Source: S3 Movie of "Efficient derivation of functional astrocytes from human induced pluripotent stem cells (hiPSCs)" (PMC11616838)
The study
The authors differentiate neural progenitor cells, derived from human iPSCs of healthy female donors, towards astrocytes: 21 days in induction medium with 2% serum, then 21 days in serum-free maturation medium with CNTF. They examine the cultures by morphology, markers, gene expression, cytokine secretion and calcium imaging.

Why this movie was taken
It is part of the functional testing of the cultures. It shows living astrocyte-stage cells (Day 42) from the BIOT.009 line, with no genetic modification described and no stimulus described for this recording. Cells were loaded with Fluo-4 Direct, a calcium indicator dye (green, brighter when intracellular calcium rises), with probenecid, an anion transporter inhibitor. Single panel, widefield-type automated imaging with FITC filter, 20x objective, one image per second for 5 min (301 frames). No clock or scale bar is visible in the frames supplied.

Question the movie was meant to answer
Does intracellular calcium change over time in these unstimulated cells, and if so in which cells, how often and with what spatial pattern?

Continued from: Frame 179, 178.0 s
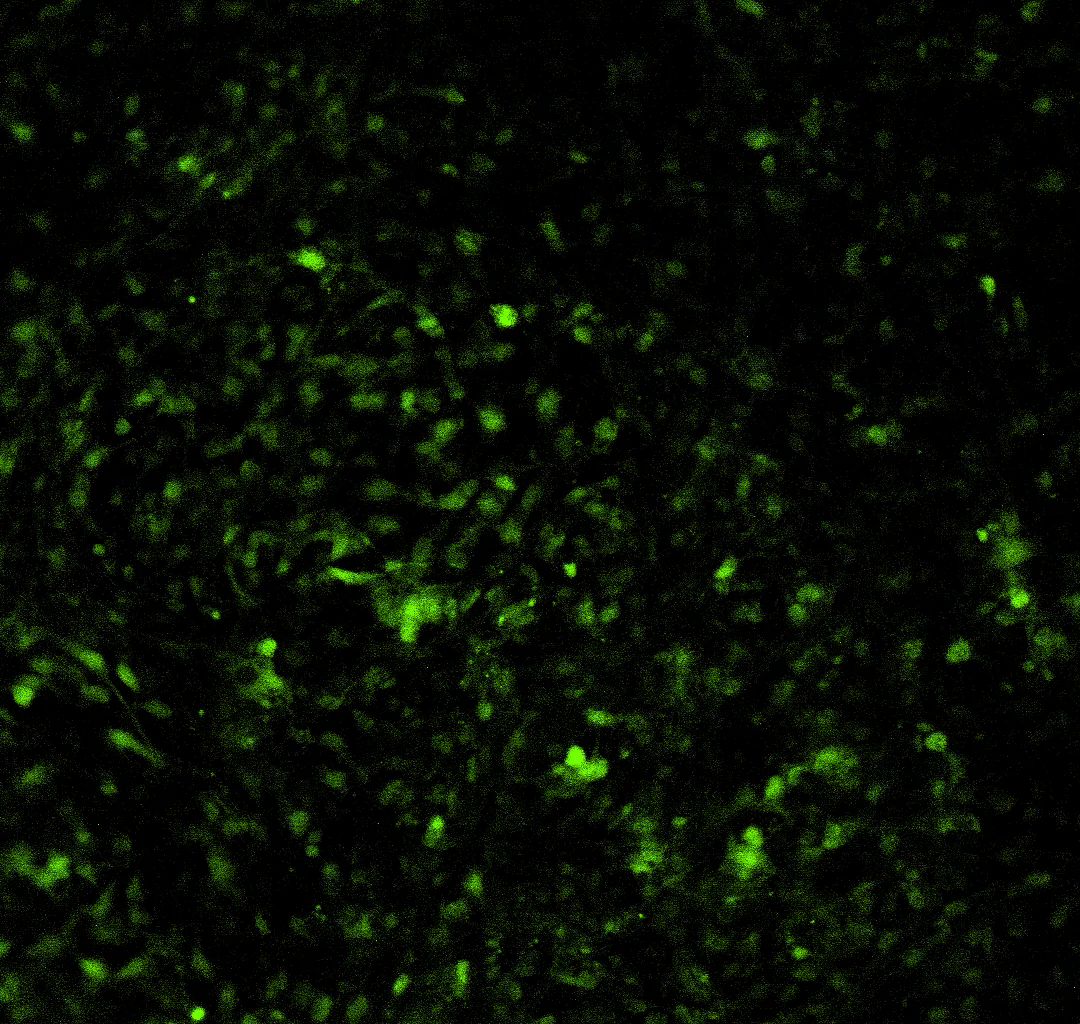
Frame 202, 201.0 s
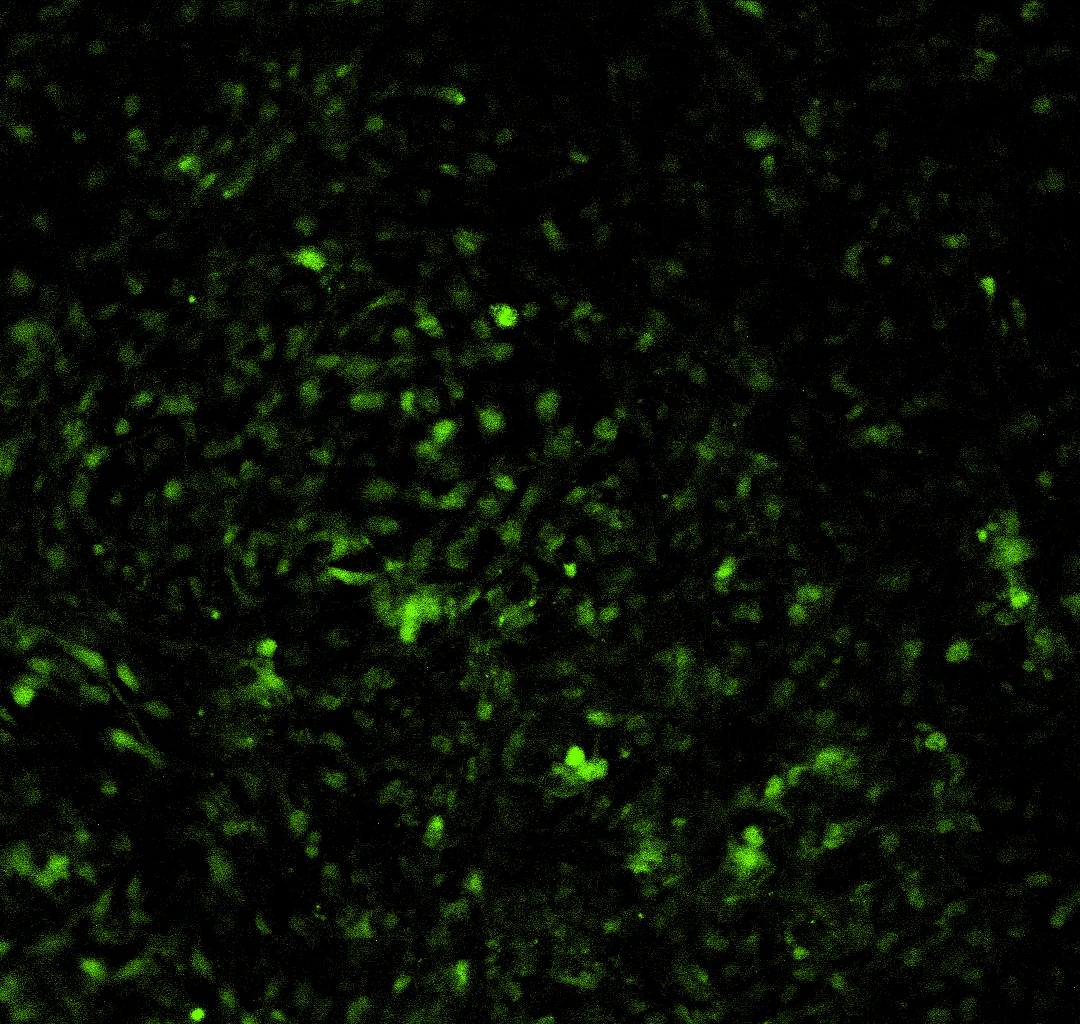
The astrocyte-stage cells keep signalling locally, and one site shows good evidence of repetition. The end of the elongated cell near the top regains its small bright spot between about 187 and 192 s and largely holds it through 201 s, after losing it earlier. Recurrence in the same place makes a confined calcium rise more likely, perhaps at a cluster of IP3 receptors or a calcium-entry site, though dye movement remains possible.

Above the central patch, one soma that had been climbing slowly rises faster after about 184 s and peaks near 197 s at roughly twice its earlier signal. Such a gradual rise suggests release balanced for a time by continued entry or slow clearance. Left of it, a compact spot flares from 185 to 188 s, is about half gone by 193 s and nearly gone by 197 s. It rises and decays without moving, which favours a brief transient in a small cell or process over drifting debris.

The second of the small fast cells to the lower right flashes at about 186 s, its third event, again rising within 2 s. The gaps between its events are roughly 40-50 s, so it looks like a regular oscillator. The soma right of the punctate cell, raised at 178 s, fades. The patch core is steady, and no ordered spread links these sites.

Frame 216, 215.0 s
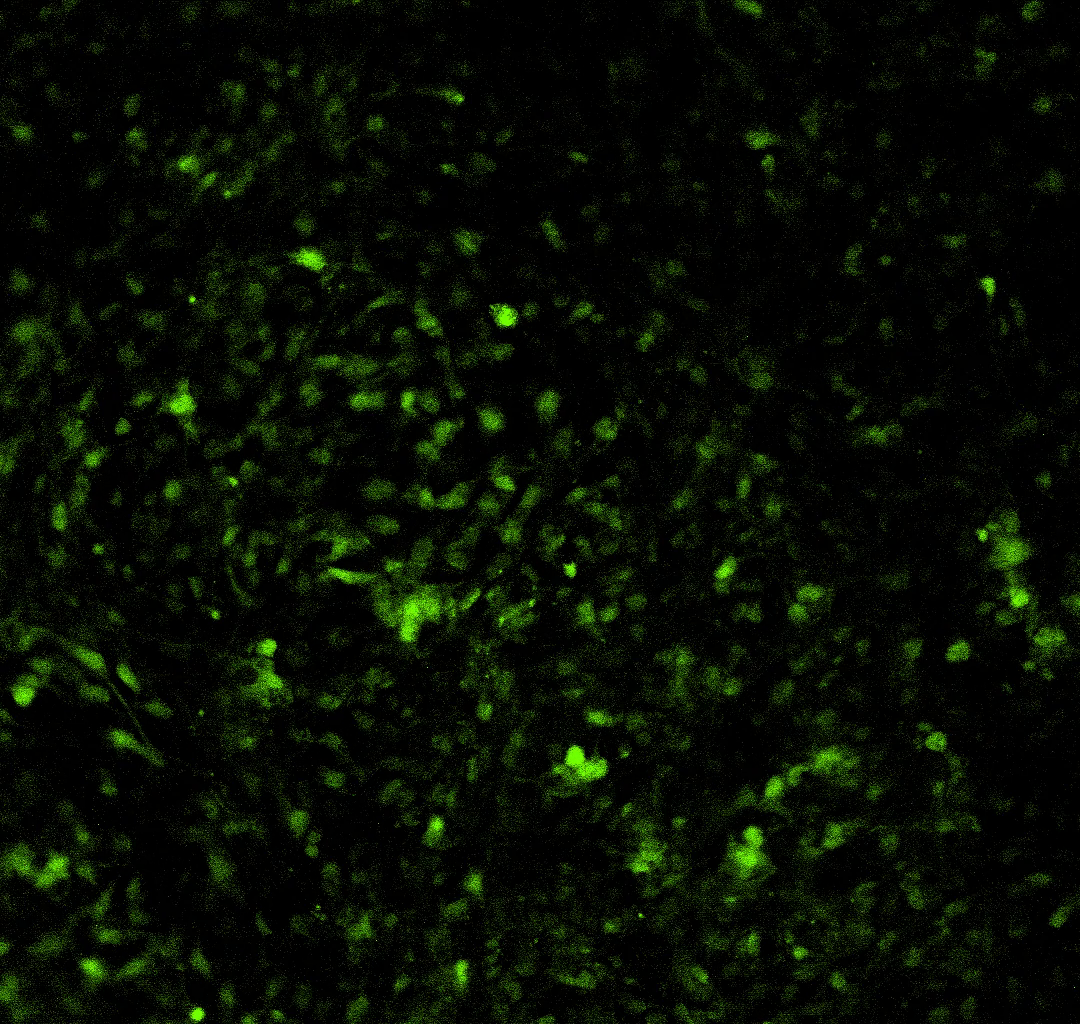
Another astrocyte-stage cell fires a clear transient, and this time calcium rises in its processes as well as its soma. Left of and above the central patch, it begins to brighten by about 204-206 s, is at its brightest from 210 to 213 s and is slightly lower at 215 s. Short tapering extensions light up with the soma, so release or calcium diffusion probably reaches the bases of its branches. The cells touching it stay at their earlier level.

The compact spot below it, which flared at 186-188 s, brightens again at the same place from about 213 s. A repeat there after half a minute argues against drifting debris. An elongated cell nearer the left edge also rises strongly, more than doubling between 210 and 215 s. Their delays of 5-6 s behind the branched cell leave a local ATP or gap-junction signal possible. However, the spot fired before without the branched cell, and quiet cells lie between them, so independent triggers are at least as likely.

On the far right, a soma is brighter by 215 s. It has risen at this site about every 45 s through the recording, another sign of an intrinsic rhythm. The soma above the patch that peaked near 197 s is now fading, so its elevation was prolonged but reversible, and the top cell's end spot weakens again.

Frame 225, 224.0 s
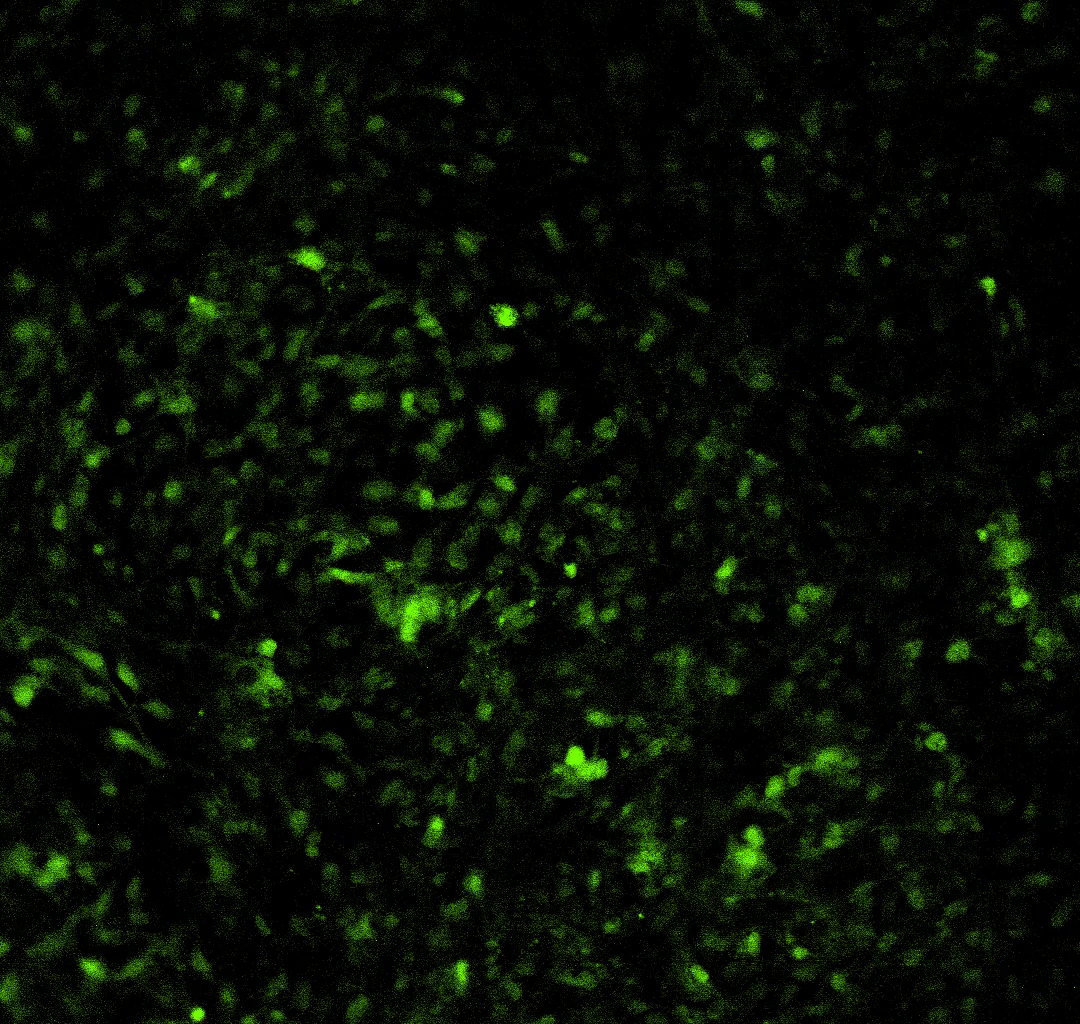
One astrocyte-stage cell clears its calcium while another, above it, begins to fire. The branched cell that peaked around 210-213 s is clearly weaker by 218-220 s, but about a third of its rise remains at 224 s. Its soma and short processes fade together, as expected if pumps clear calcium throughout the cell.

The cell beside the persistent punctum starts to rise near 218 s, is about half-way up by 221 s and is bright across its soma by 224 s. It is the cell that fired near 108 s, so a whole-cell transient recurs there after about two minutes, with time for its ER store to refill. The punctum was present beforehand, which supports trapped dye or debris beside the responding soma. A close neighbour to its right also peaks at 218 s, but that neighbour has fired near 25, 88 and 159 s without it, so the coincidence is weak evidence of coupling.

Activity is unusually dense in these seconds. A small soma just above the central patch roughly doubles, peaking near 220-224 s. The elongated cell near the left edge peaks at 218 s. Two cells toward the bottom right begin large, slower transients, and a fast cell to the lower right flashes again near 224 s. These sites lie too far apart to form an ordered front. The small spot below the branched cell and the far-right soma both fade.

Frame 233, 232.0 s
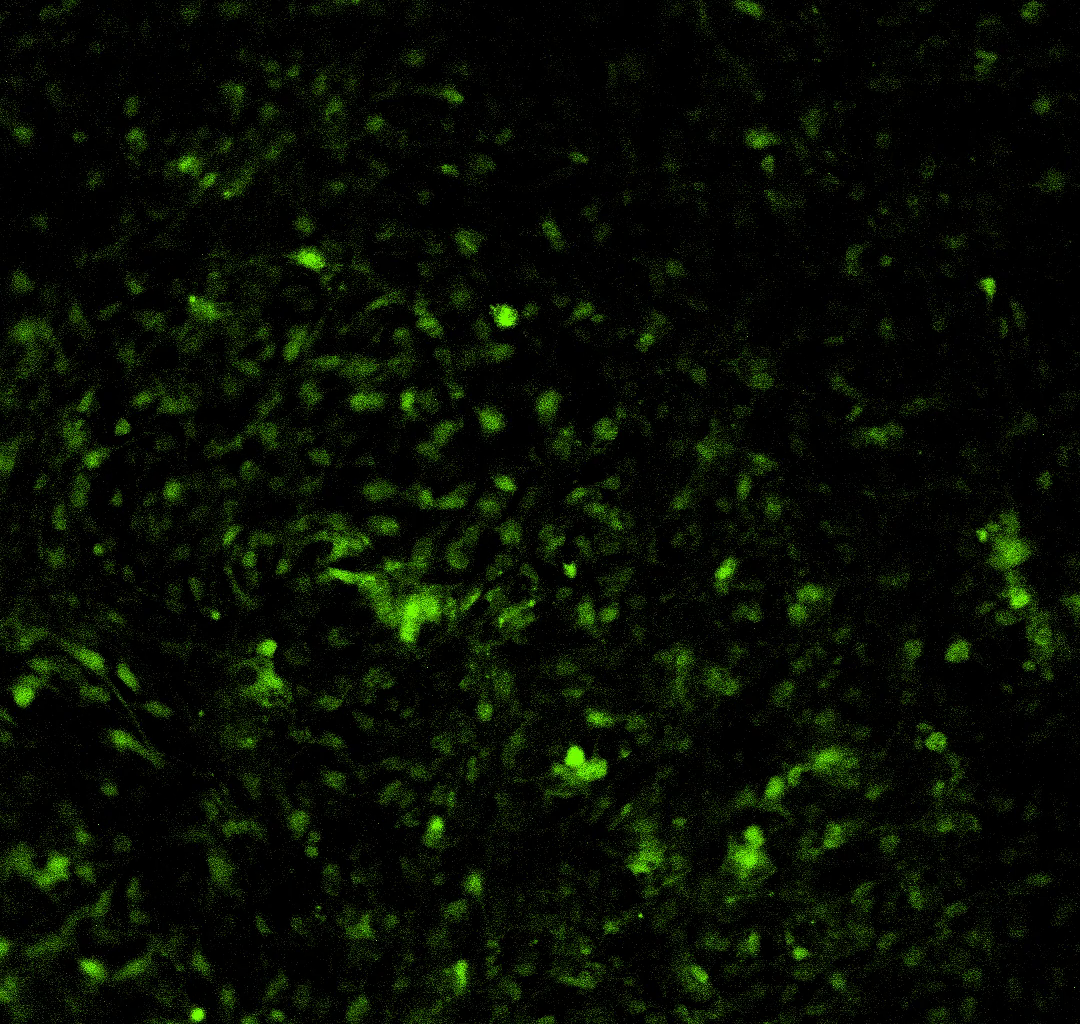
The cell beside the persistent punctum reaches its calcium peak at about 226-227 s and is only beginning to clear it by 232 s, when most of the rise remains. Its fast rise and much slower fall match its event near 108 s, so the same cell probably releases and re-pumps calcium repeatedly. The punctum beside it does not change. The branched cell below has returned to its baseline.

At the upper left side of the central patch, calcium rises in a cell that has not fired strongly before. From about 225 s the area between the slender process and the patch core fills in, and by 232 s it is more than twice as bright as at 215 s, so that the two look continuous. This is not the elongated cell on the patch's upper edge that rose near 25, 89 and 158 s. That cell lies just to the right and is only starting to brighten. So at least two overlapping cells here produce calcium rises of their own.

The small soma above the patch that peaked near 220-224 s fades over the same seconds. Its fall overlaps with the new rise, about four to five soma widths away, so a slow local signal is possible, but cells between them have not fired. The patch core changes little, and no wave crosses the layer.

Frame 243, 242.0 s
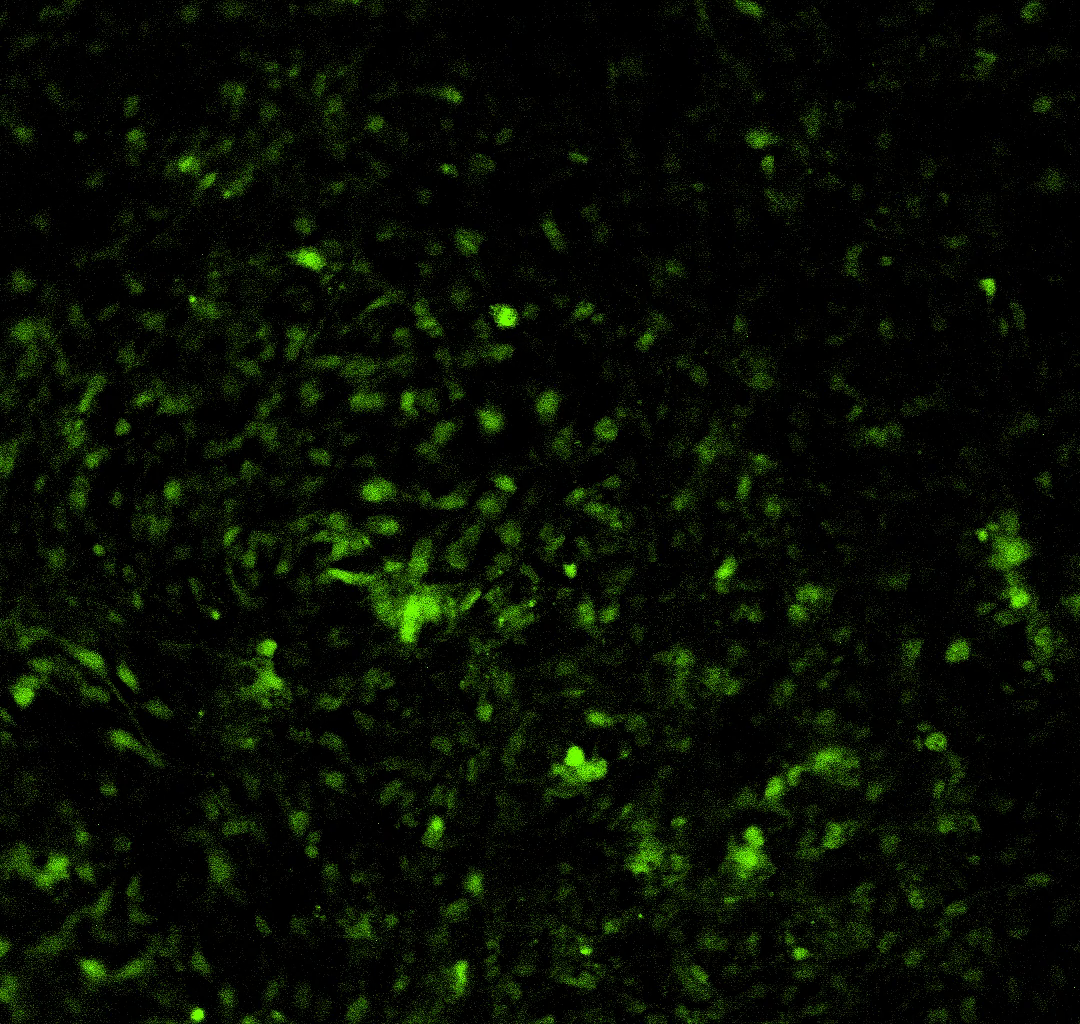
Calcium handling around the central patch shifts among several neighbouring cells. The area between the slender process and the patch core, filled in at 232 s, loses about half its rise over these 10 s. The elongated cell on the patch's upper edge brightens from about 235 s and has nearly doubled by 242 s. This is its fourth rise, and the gaps of roughly 65-90 s suggest a slow rhythm of its own.

Just above, a soma that was quiet throughout the earlier recording climbs from about 232 s and more than doubles by 242 s. It lies well to the left of the soma that peaked near 197 s, so this is a different cell. Two smaller somata beside it brighten over the same seconds. Here, then, a loose group of neighbours rises within about 10 s, unlike the isolated events elsewhere. A shared local signal, such as released ATP or gap-junction coupling, is possible. With this many active cells, though, some will coincide by chance, and other cells among them stay quiet.

The cell beside the punctum keeps fading and is still somewhat raised at 242 s. Near the left edge, two small cells peak by 242-243 s, too far away to suggest spread.

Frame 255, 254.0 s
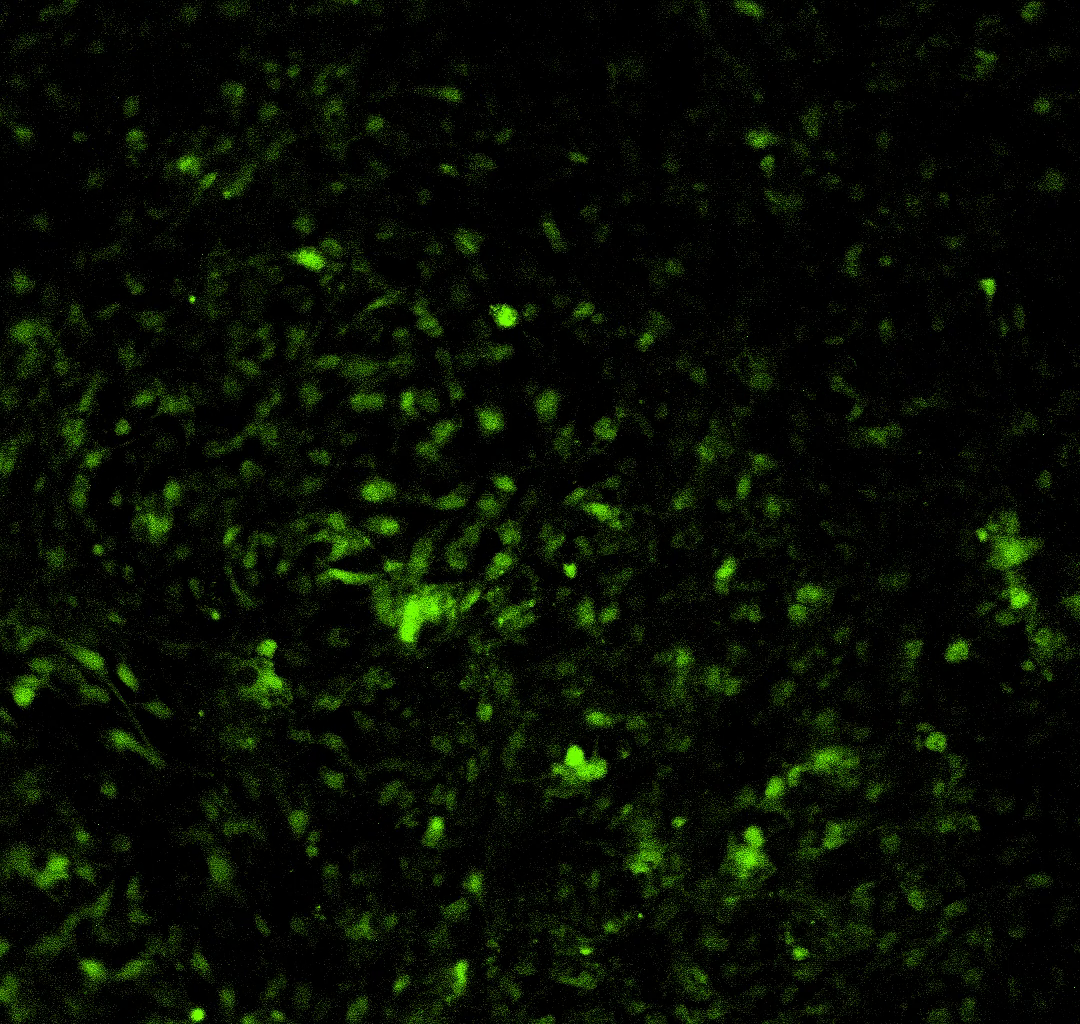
The cell left of the central patch fires its third whole-cell transient. It starts to rise by about 242 s, is bright across the same irregular outline by 246-248 s and still holds about two thirds of the rise at 254 s. Events near 57, 161 and 248 s, about 104 and 87 s apart and similar in size, fit cycles of ER release and refilling within one cell. The somata around it show no following rise.

Around the patch, the loose group of active cells widens to the right. A small cell at the patch's upper right rises from about 246 s to a peak near 252 s, the patch's right part brightens, and an elongated cell further right jumps between 250 and 254 s. From the cell at the upper left that peaked at 232 s, these half-rise times drift rightward by about 24 s over nine or ten soma widths. That could be a slow relay from cell to cell. But several cells in between do not join, and the elongated upper-edge cell was due on its own rhythm, so chance timing is not excluded.

That upper-edge cell peaks at 245 s and fades, while the soma above it stays raised. The small cells near the left edge dim. Elsewhere most of the layer stays steady.

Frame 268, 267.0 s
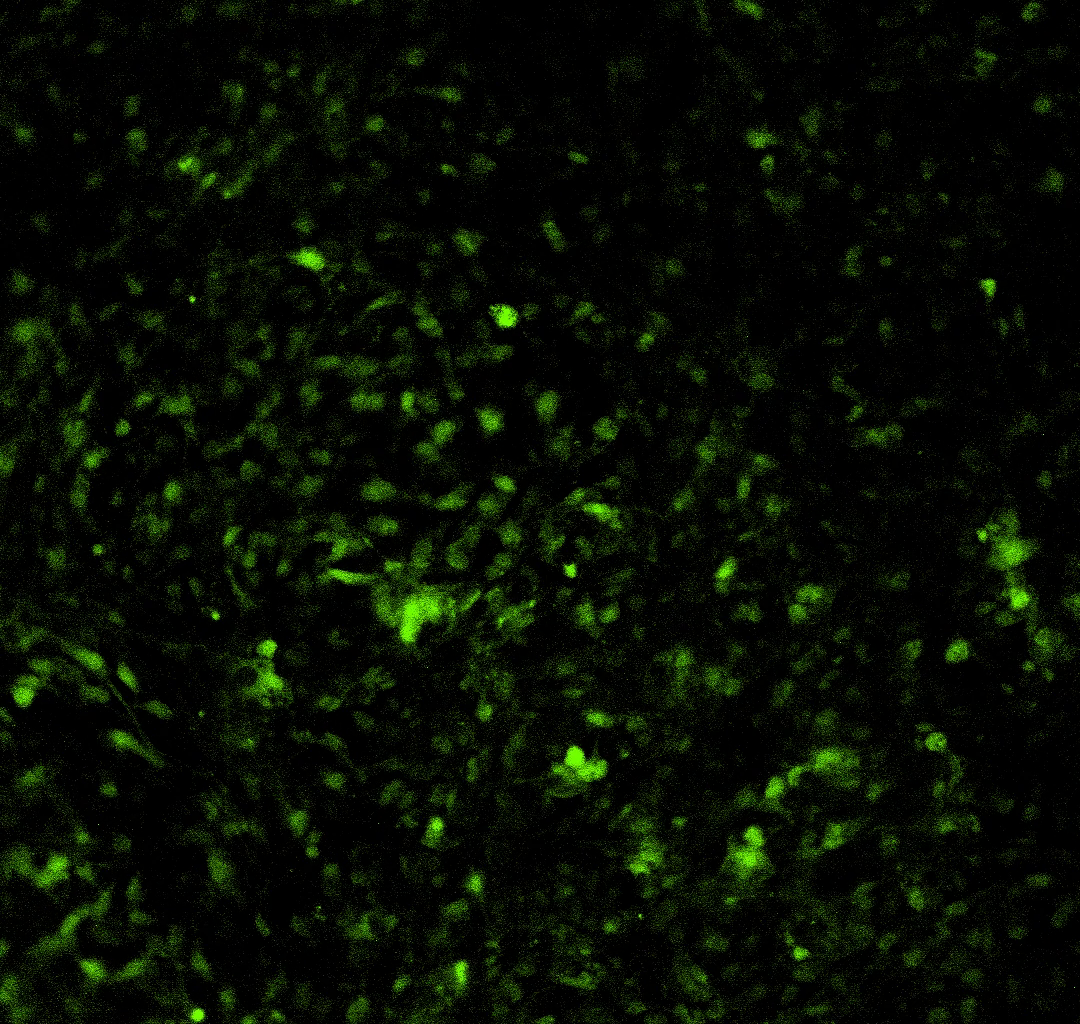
Many of the astrocyte-stage cells are clearing calcium, while two cells toward the lower left begin new transients. One, near the left edge, rises about fourfold between 254 and 264 s and is already lower at 267 s. The other, below it, climbs more slowly and has about doubled by 267 s. Both sites rose once before, near 176 and 138 s, so these look like repeats in the same cells. They lie near each other, but their earlier events were far apart in time, which argues against firm coupling.

The cell that fired near 248 s, left of the central patch, is at about half its peak by 260 s and still somewhat raised at 267 s. This third recovery is slower than its first, perhaps because pumping is lagging behind release or entry.

The soma just above the patch falls to near its earlier level by 267 s, having stayed above half its peak for about 25 s. Its decline argues against irreversible calcium overload. The cells around the patch that rose with it dim together. The elongated cell further right stays at a plateau through 267 s, so entry or repeated release probably offsets clearance there. One of the fast cells to the lower right flashes again near 260 s. The patch core and most other cells hold steady.

